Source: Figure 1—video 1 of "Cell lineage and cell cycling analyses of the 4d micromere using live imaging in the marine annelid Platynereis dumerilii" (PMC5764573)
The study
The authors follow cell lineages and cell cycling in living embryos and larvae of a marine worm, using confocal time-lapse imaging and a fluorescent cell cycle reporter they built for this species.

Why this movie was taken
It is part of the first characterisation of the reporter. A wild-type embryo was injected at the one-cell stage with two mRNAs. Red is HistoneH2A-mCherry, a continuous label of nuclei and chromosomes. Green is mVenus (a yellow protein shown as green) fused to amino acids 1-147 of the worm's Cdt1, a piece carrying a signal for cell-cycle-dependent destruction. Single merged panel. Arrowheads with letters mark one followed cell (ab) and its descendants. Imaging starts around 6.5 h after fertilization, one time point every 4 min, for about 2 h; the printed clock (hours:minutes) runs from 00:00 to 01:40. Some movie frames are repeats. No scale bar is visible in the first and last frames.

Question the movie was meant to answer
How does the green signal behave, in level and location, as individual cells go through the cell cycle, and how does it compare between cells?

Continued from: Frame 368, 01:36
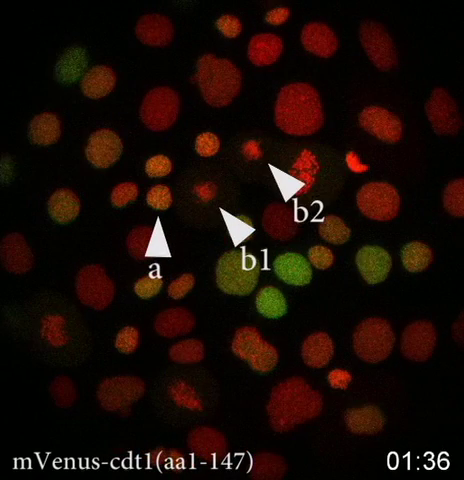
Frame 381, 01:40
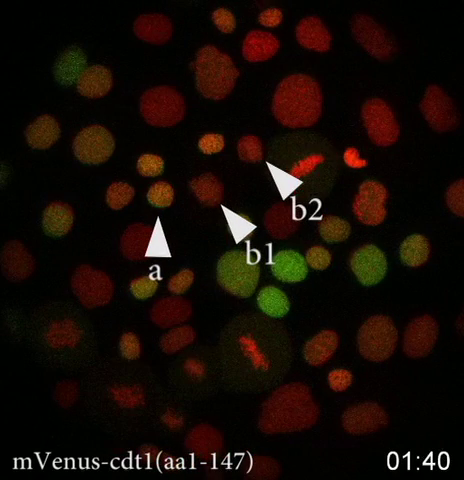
Daughters b1 and b2 return to interphase together. Within 4 min, their compact chromatid sets become swollen nuclei and the faint mVenus-Cdt1 haze fades. Each nucleus holds only modest reporter, b1 perhaps slightly more, as expected if they share the small pool b had at mitosis. Clearance may already have begun, but the movie ends too soon to show it.

Sister a still holds its reporter. In the hour since ab divided, b has completed a full cycle while a has stayed in interphase without clearing, most simply explained by prolonged G1.

The cell beside b2 has aligned its chromosomes into a metaphase plate, and the bilobed nucleus next to the bright cluster, whose mVenus had tripled since 00:56, has gone from intact to metaphase, releasing its reporter. A nucleus beyond b2 has become notched and granular, probably prophase. On the near flank, the small daughter's chromatin has opened into a reporter-positive nucleus, while its counterpart beyond b is still compact 12 min after chromatid separation. The central nuclei remain bright, consistent with long G1 or cycle arrest.

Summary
This *Platynereis* embryo is in spiral cleavage, and its cells divide out of step, often unequally. mVenus-Cdt1(1-147) level probably reflects steady synthesis from injected mRNA minus destruction at S phase, likely through CRL4-Cdt2. Its location follows the nuclear envelope: it disperses when the envelope opens, persists through chromatid separation, and re-enters rebuilt nuclei within about 4-8 min. Fast-cycling daughters then lose most of it within about another 4-8 min, so their G1 is probably very short. Reporter reaches a minimum some 8-20 min after division and then climbs steadily until the next mitosis, about threefold in most nuclei followed. One large cell went from mitosis to mitosis in about 24-32 min; b took 56 min.

Cell ab gained reporter continuously, about fourfold from 00:00 to 00:32, and separated its chromatids by 00:40. The larger daughter, b, had recaptured reporter at 00:44, cleared most by 00:52 and reached its minimum at 01:00. It then nearly tripled its reporter by 01:24, was in mitosis by 01:28, separated its chromatids by 01:36, and had formed b1 and b2 nuclei by 01:40. The smaller daughter, a, stayed in interphase with its reporter retained. The central nuclei brightened by about 1.6- to 2-fold in the first hour and never cleared.

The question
The movie answers this clearly for location and partly for phase. mVenus-Cdt1 is nuclear in interphase and cytoplasmic from envelope opening to telophase (00:24, 00:52, 01:16), then nuclear again in daughters. Its level falls soon after mitosis in fast-cycling cells and rises before the next one. Cells differ strongly: b cleared its reporter and divided again while a retained it (00:44 to 01:40). With no S-phase marker, loss at S-phase onset, the rise in G2 and retention in G1 are inferences, though a Cdt1 PIP-degron reporter behaves this way in mammalian cells [PMC11564245]. Trend tells more than level: b entered mitosis with half of ab's reporter. mRNA inheritance, nuclear volume and depth also affect brightness; at 01:36 even the central nuclei look about 20% dimmer.

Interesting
Small daughters of unequal divisions often keep mVenus longer than their large sisters. a does so for about an hour, and the tiny nucleus in the bright cluster for the whole movie while its larger sister clears, regains reporter and divides (01:00-01:04). Unequal cleavage may set G1 length. The pattern is not universal: one small daughter beyond b lost half its reporter by 01:24 and most by 01:36. EdU pulses in tracked sisters, with a PCNA reporter, would test whether S phase is delayed.

The central nuclei stay mVenus-rich for 100 min without dividing. They may be in long G1 or have left the cycle early; retention is certain, arrest is not. Exit is plausible: in a companion movie with the same reporter, labelled prototroch cells, described as leaving the cycle, also stay bright, and most prototroch cells exit at about 6 h [PMC6805352]. The central cells' identity is not shown here. Longer imaging, cumulative EdU and lineage or differentiation markers would distinguish these.

Some daughter nuclei lose reporter while still lobed (00:44, 01:04). Replication may begin before the chromosome compartments fully merge, as reported in karyomeres of other early embryos. I am moderately sure of the order, less sure of the cause. Fast imaging of PCNA with an envelope marker, plus a mutated PCNA-binding degron in the reporter, would test it.

